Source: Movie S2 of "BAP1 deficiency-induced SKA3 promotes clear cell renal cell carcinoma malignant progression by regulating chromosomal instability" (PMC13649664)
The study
The authors work with human renal carcinoma cell lines, tumour samples and mouse xenografts. They change the level of SKA3, a component of the spindle and kinetochore-associated complex, and ask how it affects mitosis and tumour behaviour, and what controls its level.

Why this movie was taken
It is one of three live-imaging movies of mitosis. Movie S1 shows empty-vector control cells; Movies S2 and S3 show cells carrying extra SKA3 fused to GFP. Stable lines were made by lentiviral infection of 769-P and 786-O cells; the caption says only "RCC cells", so which line is shown is unsure. Green is SKA3-GFP; red is H2B-mCherry, which labels chromatin. Single merged panel. Imaged on a lattice light-sheet microscope (40x water objective) at 37 °C; the methods give one image every 5 min for 12 h in total, but no clock is printed and the file may be an excerpt. Scale bar 20 µm.

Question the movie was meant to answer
How do the chromosomes and SKA3-GFP behave over time in living cells that overexpress SKA3, and does division look normal?

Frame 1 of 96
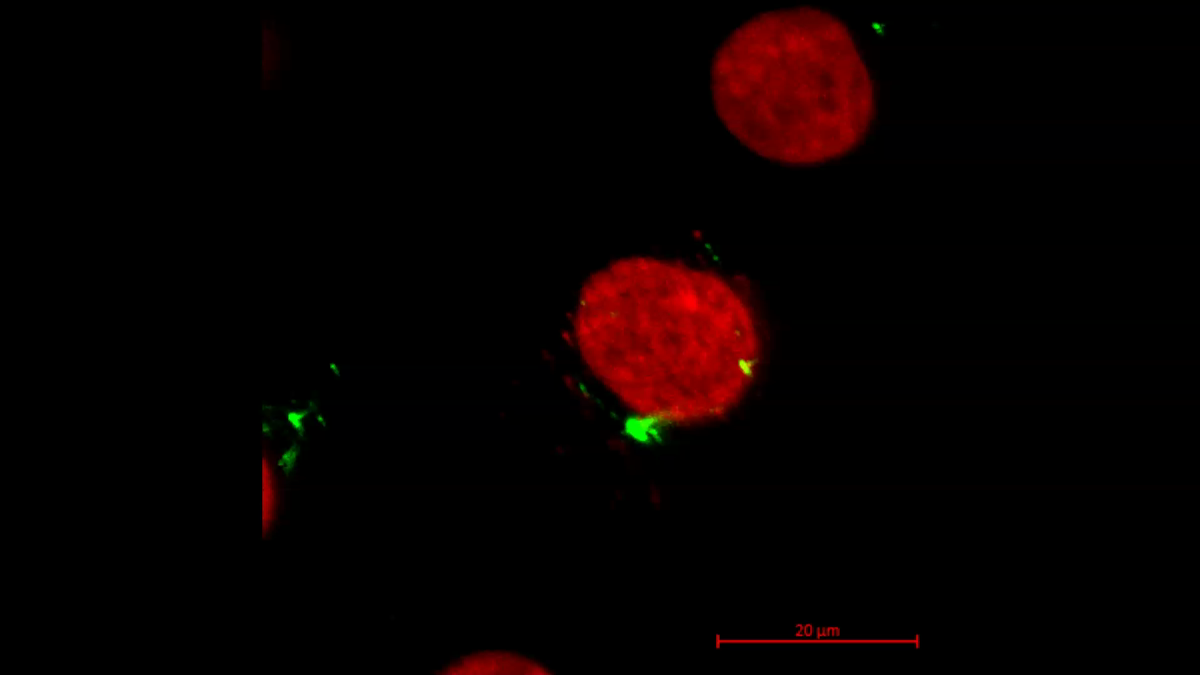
These are renal carcinoma cells about to be followed through division. In mitosis, each chromosome attaches to spindle microtubules through its kinetochores. From other work, SKA3 acts with SKA1 and SKA2: the complex is recruited largely by the Ndc80 complex after CDK1 phosphorylates SKA3, and it helps kinetochores hold growing and shrinking microtubule ends. Cells normally delay anaphase until kinetochores are properly attached. The experiment asks whether excess SKA3 disturbs alignment, segregation or timing.

The cells are now in interphase. H2B-mCherry fills rounded, smooth-edged nuclei, the central one about 18 µm long, with finely textured chromatin and no separate chromosomes. Its stronger signal could reflect more DNA or simply higher reporter expression, so it does not show that mitosis is near.

SKA3-GFP does not form the many paired dots expected of mitotic kinetochores. It gathers in a bright clump against the central nucleus, with a smaller patch overlapping the nuclear edge and scattered cytoplasmic specks; a neighbouring cell has similar clusters. These are probably accumulations of excess fusion protein, though a centrosomal or vesicular pool is possible. Faint H2B-mCherry specks outside the nucleus could be chromatin fragments, but mCherry also survives in lysosomes, so they do not establish chromosome loss.

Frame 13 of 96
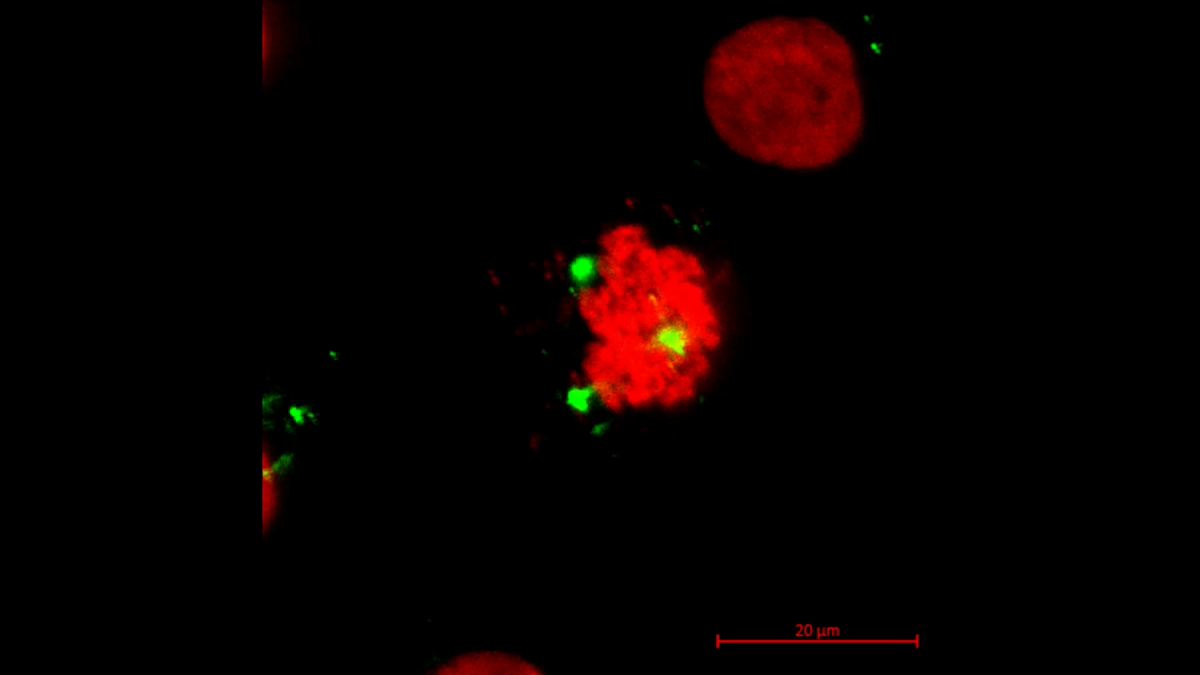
The central cell has entered mitosis and is now probably in prometaphase. Its chromatin first coarsened inside a still smooth nucleus (prophase, frame 7), then became a dense, lobed mass about 18 µm long with no smooth border, so the nuclear envelope has probably broken down. H2B-mCherry brightens because condensin-driven compaction packs the histones closer; the neighbouring nucleus stays smooth and dim. No metaphase plate has formed yet.

The spindle poles seem to have appeared apart from the old clump. In prophase, two new small SKA3-GFP spots showed over the nucleus about 10 µm apart, one very faint; by frame 13 large foci about 11 µm apart occupy the matching places, many times brighter. In other cells, exogenous SKA1 labels centrosomes, spindle microtubules and kinetochores [PMC4821802], so these are probably maturing poles. The interphase clump kept its place beside the chromosomes and its brightness, making a third focus, probably an aggregate, though an extra centrosome is possible; the small edge patch is no longer separate. Microtubules are unlabelled. Each image is held for six frames, so entry took at most two image steps, about 10 min if the file keeps the 5-min interval.

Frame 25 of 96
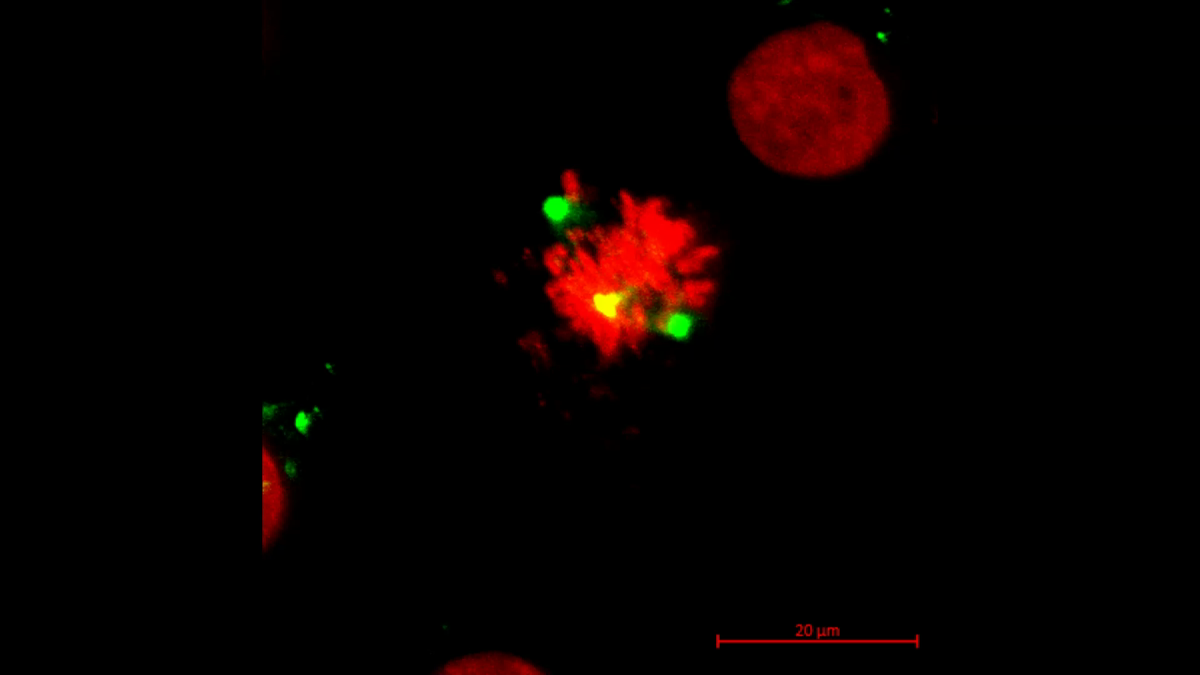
The cell is building a spindle and beginning to gather its chromosomes, but it is still in prometaphase. The H2B-mCherry mass has loosened into rod-like arms pointing outward, and most of it now lies between two SKA3-GFP foci about 17 µm apart, the two that arose in prophase. Faint SKA3-GFP threads run from one to the other through the chromatin, with small dots along them (frames 19–25), as expected if SKA3 coats spindle microtubules and begins to load onto kinetochores, so both foci are probably poles. In other cells, polar ejection forces push arms outward while kinetochores draw chromosomes to the equator.

A small chromatin piece sits beside one pole, probably a chromosome that has not yet congressed; at this stage that can be normal.

The third focus, probably the old interphase clump judging by the shortest path between images, has moved from beside the chromosomes to overlap them. A third pole remains possible, since faint signal bridged it to the nearby pole midway. This is two more image steps, about 10 min if the interval is 5 min.

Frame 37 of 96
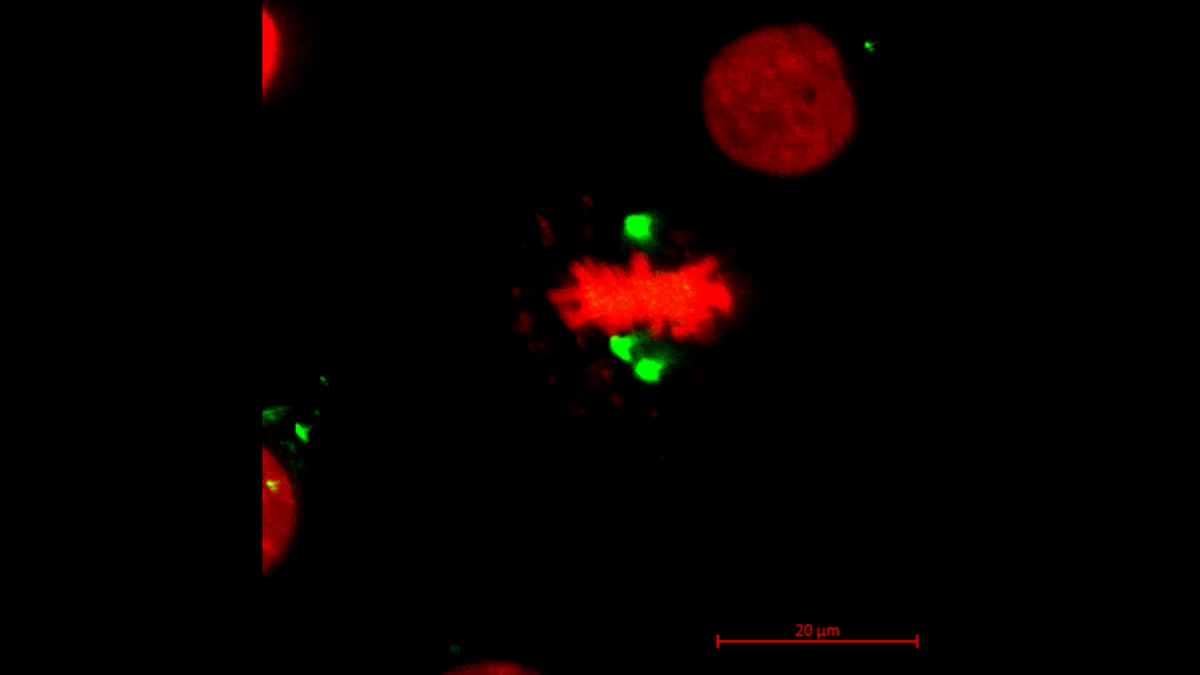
The cell has aligned its chromosomes on a bipolar spindle and is now in metaphase, or just short of it. The H2B-mCherry arms have gathered into a plate about 19 µm long, lying across the line between two SKA3-GFP poles roughly 14 µm apart. The spindle turned by some 40° with its plate, probably through dynein pulling on astral microtubules at the cortex. The chromosome beside the pole is no longer visible there, so it has probably congressed, although it could have left the imaged plane.

SKA3-GFP now also forms a band of fine dots about 11 µm long in the core of the plate, leaving the outer arms unlabelled. This is the pattern expected of kinetochores gathered at the equator; in HeLa cells SKA binds kinetochores in prometaphase and peaks there at metaphase [PMC5703607]. Sister pairs are not resolved.

The third SKA3-GFP focus stayed over the forming plate, then emerged about 3.5 µm from one pole. The straight plate argues against an active third pole. Dynein may be carrying an irregular aggregate poleward, or an extra centrosome may be clustering with that pole. The chromosomes have not separated.

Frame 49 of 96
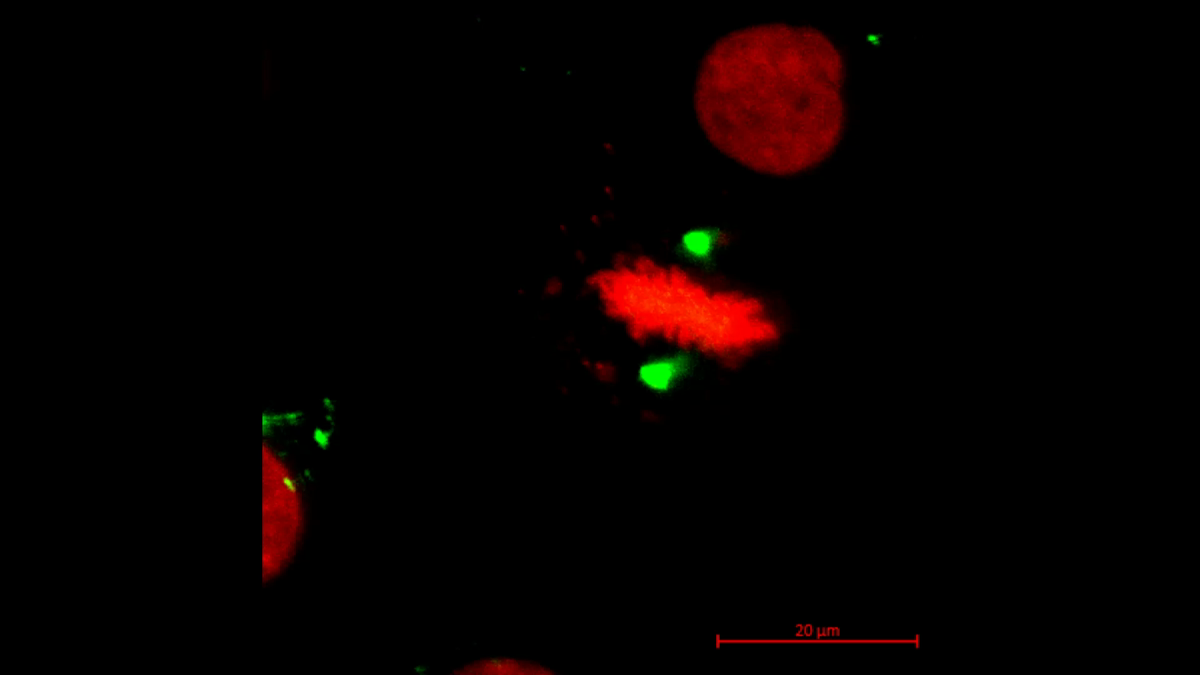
The cell is holding a bipolar metaphase and tightening it. The chromosome arms that stuck out toward the poles have drawn in, so the H2B-mCherry plate is more compact and has a more even edge, though still about 20 µm long. Plate and poles turned together by roughly 20°, while the poles stayed about 14 µm apart, so the spindle rotates as one unit, probably still under cortical dynein pulling.

The third SKA3-GFP focus is no longer separate. It appears to have merged with the nearby pole, whose signal is now larger, although it could have moved behind it. Merging fits both ideas I raised, poleward transport of an aggregate or clustering of an extra centrosome, and makes a multipolar division less likely.

The faint H2B-mCherry specks remain outside the plate, which argues against their being chromosomes with working kinetochores, but not against acentric fragments. Sister chromatids have not visibly separated; the spindle checkpoint may still be active, but nothing here reports it.

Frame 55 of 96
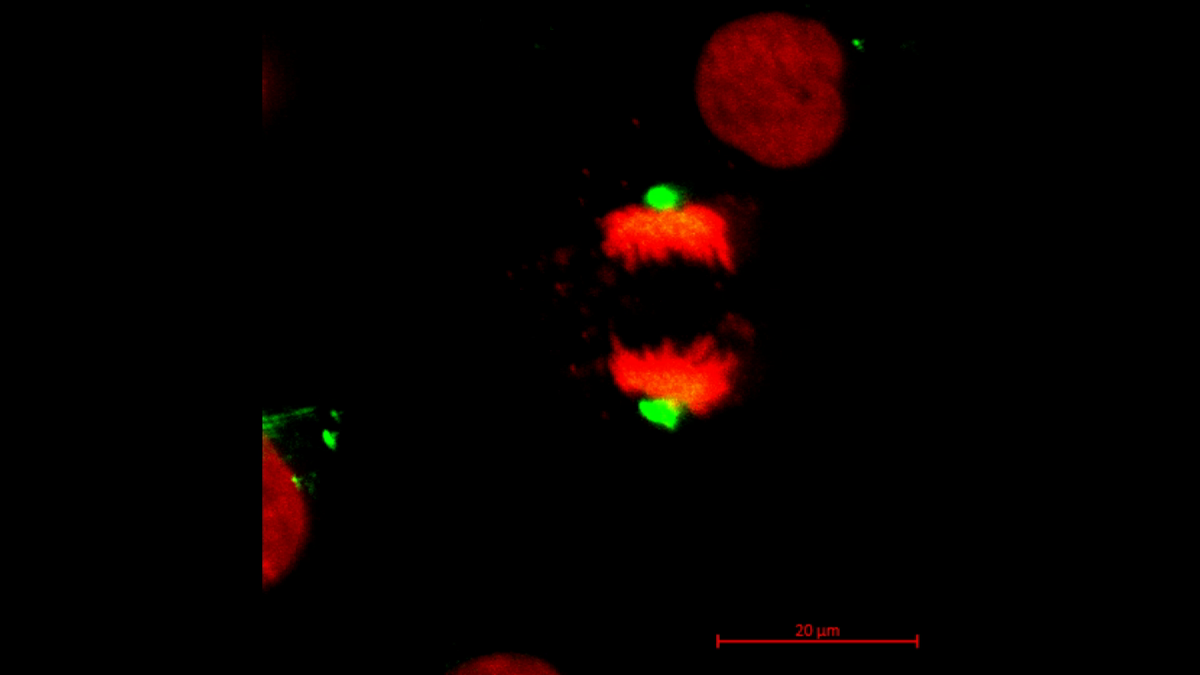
The cell has entered anaphase and is pulling its sister chromatids apart on two poles. The single H2B-mCherry plate has become two sets of similar size, their centres about 14 µm apart, with arms trailing toward the equator as expected when kinetochores lead. Chromosome-to-pole distance has fallen from roughly 7 to 3.5 µm (anaphase A), while the SKA3-GFP poles moved from 14 to about 21 µm apart (anaphase B). In other cells, APC/C activates separase, which cuts cohesin; kinetochore microtubules then shorten as midzone sliding and cortical dynein lengthen the spindle.

The band of SKA3-GFP dots has split with the chromatids: each set carries a denser dotted cap on its poleward side, while the trailing arms carry little, so SKA3 probably stays on the leading kinetochores. No third chromosome set forms, so the extra focus has not driven a multipolar division here.

No continuous chromatin bridge is visible. A dim mass of about 5 µm² trails one set at its side, roughly a third as bright as the sets, and a speck lies between them. The mass may be a lagging chromosome; out-of-focus arms could look the same.

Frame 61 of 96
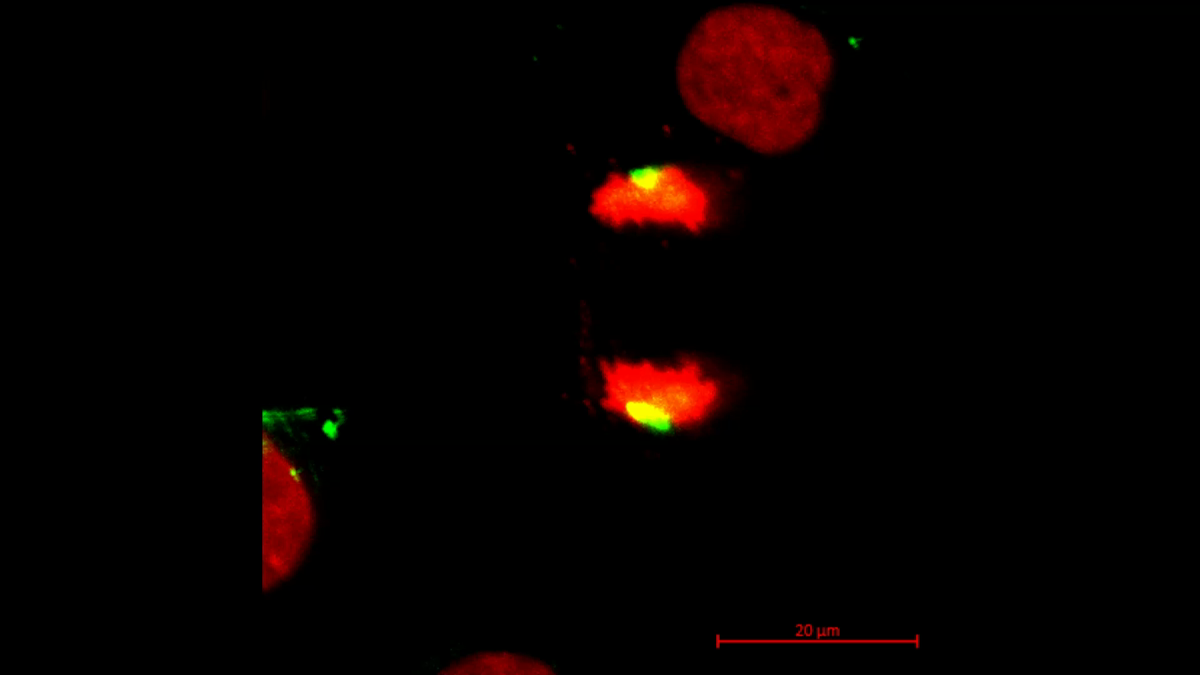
The cell has moved into late anaphase, and its two chromosome sets are closing in on their poles. The H2B-mCherry centres are now about 19 µm apart, up from 14. The SKA3-GFP poles separated by only about 2 µm more, while each set's distance from its pole fell from about 3.5 to just over 2 µm, so anaphase A made the larger contribution here. The poles now overlap the chromatin, and the dotted SKA3-GFP cap persists on the poleward side of each set, as if the complex is still on kinetochores while they are pulled in.

The trailing arms have been pulled in, leaving two compact sets of similar size with a clear gap between them. Continued condensin activity probably helps shorten the arms.

The dim mass that trailed one set is no longer separate. It may have been late arms or a chromosome that lagged briefly and rejoined, or it may have left focus; lasting lagging chromatin looks less likely. A speck still lies between the sets. The faint specks alongside now form a loose column; an ingressing furrow may be crowding them inward, but the membrane is unlabelled. SKA3-GFP is not visible at the midzone, and no reforming nucleus is evident.

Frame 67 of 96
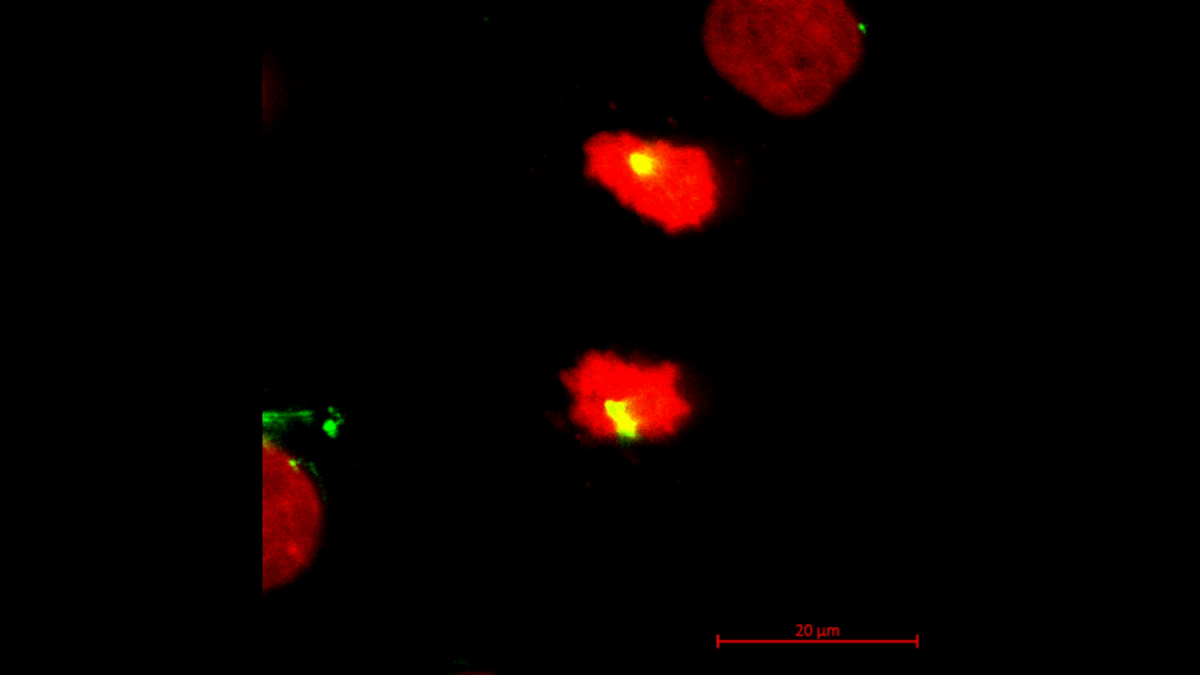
The two daughter chromosome sets have finished moving to their poles, and the cell is passing from late anaphase toward telophase. The H2B-mCherry centres have separated only a little more, from about 19 to 22 µm, and the SKA3-GFP poles by about 2 µm, while each set stays about 2 µm from its pole. Anaphase A therefore looks complete, and the remaining separation comes from spindle elongation or the daughters moving apart.

Both sets look broader with blunter arms, and one has tilted by just over 20°, so the daughters are no longer parallel. Early decondensation may contribute, but a turned set would also look wider, and smooth nuclei have not formed.

The dotted SKA3-GFP caps on the chromatin have largely gone, falling about fourfold in one image step and leaving mainly the polar foci. In other cells, SKA3 must be phosphorylated by CDK1 to bind Ndc80, so falling CDK1 activity at mitotic exit probably releases it from kinetochores.

The speck between the sets and the column beside them have gone from view, possibly out of focus. No bridge or lagging chromosome is visible, so segregation still looks bipolar.

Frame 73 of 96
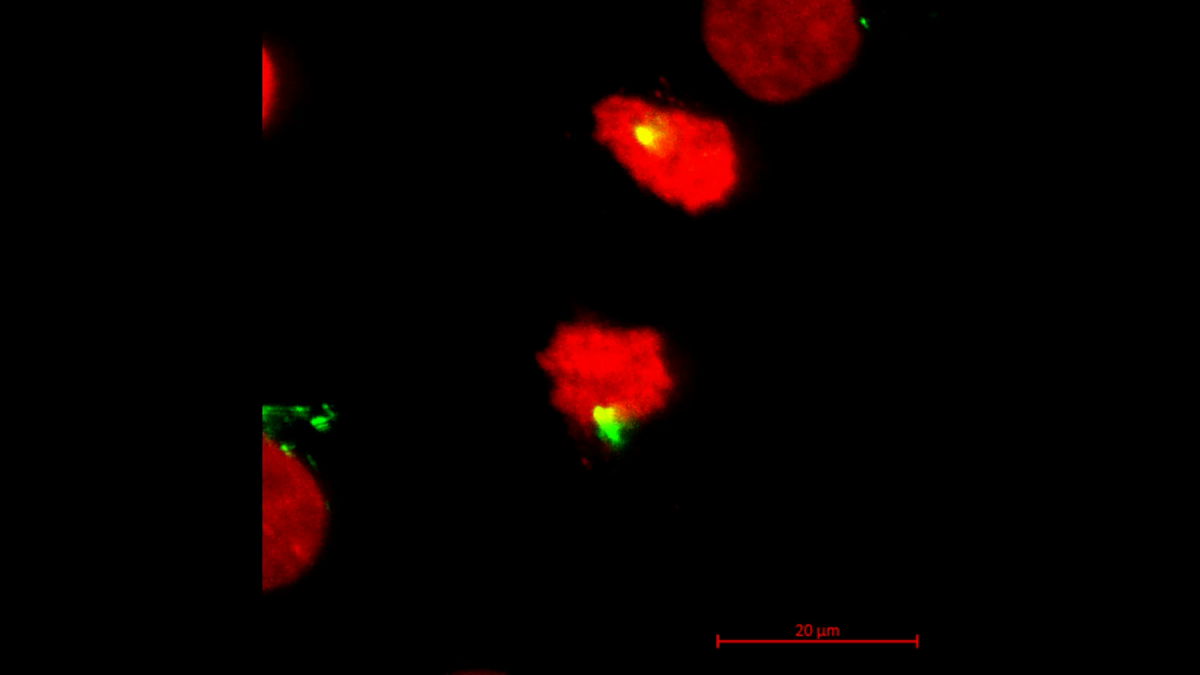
The daughters are in telophase: their chromosomes are starting to loosen and are no longer held tightly against the poles. H2B-mCherry has dimmed and become mottled, most clearly in one set, which has also broadened, so early decondensation is now more convincing than tilt alone. In other cells, falling CDK1 activity and phosphatases reverse condensation as the nuclear envelope re-forms. The outlines remain lobed, so finished nuclei are not yet evident.

The same set now lies about 5 µm from its SKA3-GFP focus, up from 2, and the focus projects beyond the chromatin. The sister's distance grew only to about 3 µm. Kinetochore fibres have probably disassembled, freeing the centrosome, though rotation of the daughter could expose the focus too. The chromosome centres have moved only about 1 µm farther apart, so segregation is essentially over.

The gap holds no visible chromatin bridge or SKA3-GFP midzone signal. Specks near each daughter remain unidentified.

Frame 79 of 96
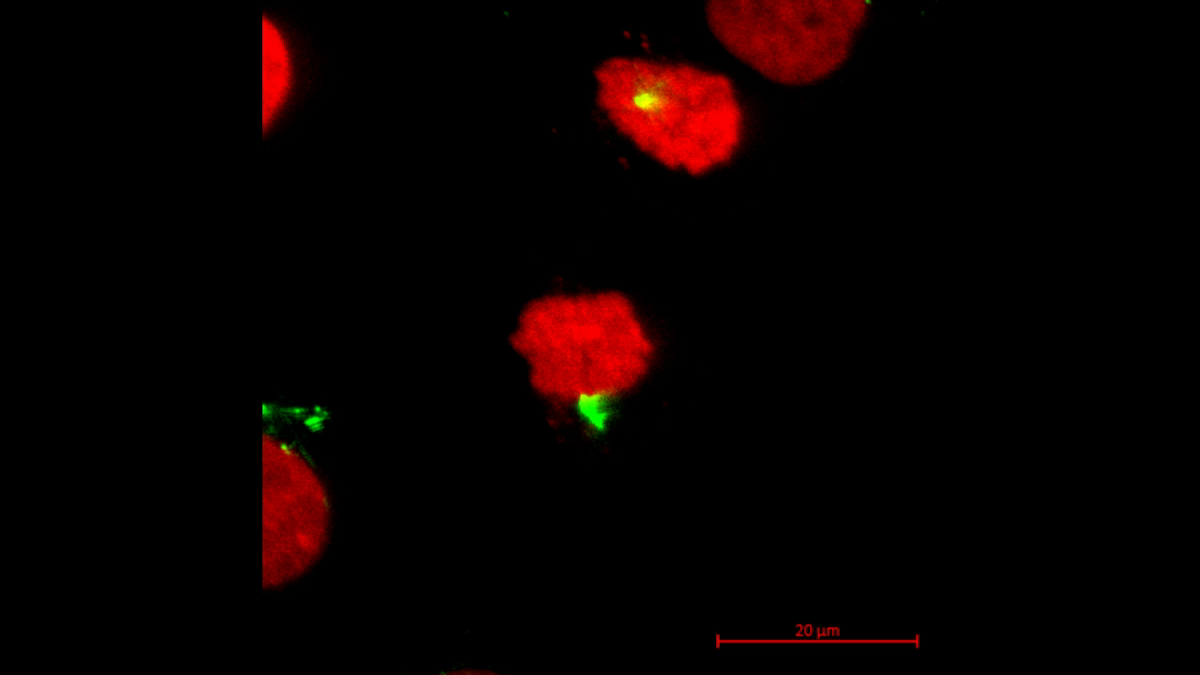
The daughters are rebuilding interphase nuclei, and they do so nearly in step. In both, H2B-mCherry has dimmed by several percent, the chromatin has spread to about 120 µm² and darker gaps have opened within it. The daughter that was more ragged has lost some of its projections, although both outlines remain scalloped. Decondensation with envelope re-formation is the likely cause, though the envelope is unlabelled.

In one daughter, the SKA3-GFP focus now sits almost wholly outside the chromatin, about 6.5 µm from its centre, as expected of a centrosome beside a re-forming nucleus. The sister's focus stays near 3 µm and still overlaps chromatin, possibly lying above or below it. Faint rays spread from it, perhaps SKA3 on remaining or newly grown microtubules.

The chromatin centres are now nearly 25 µm apart. Both daughters shifted the same way while one neighbour stayed put, so cell movement probably contributes. No bridge is visible; the small H2B-mCherry specks outside remain unidentified.

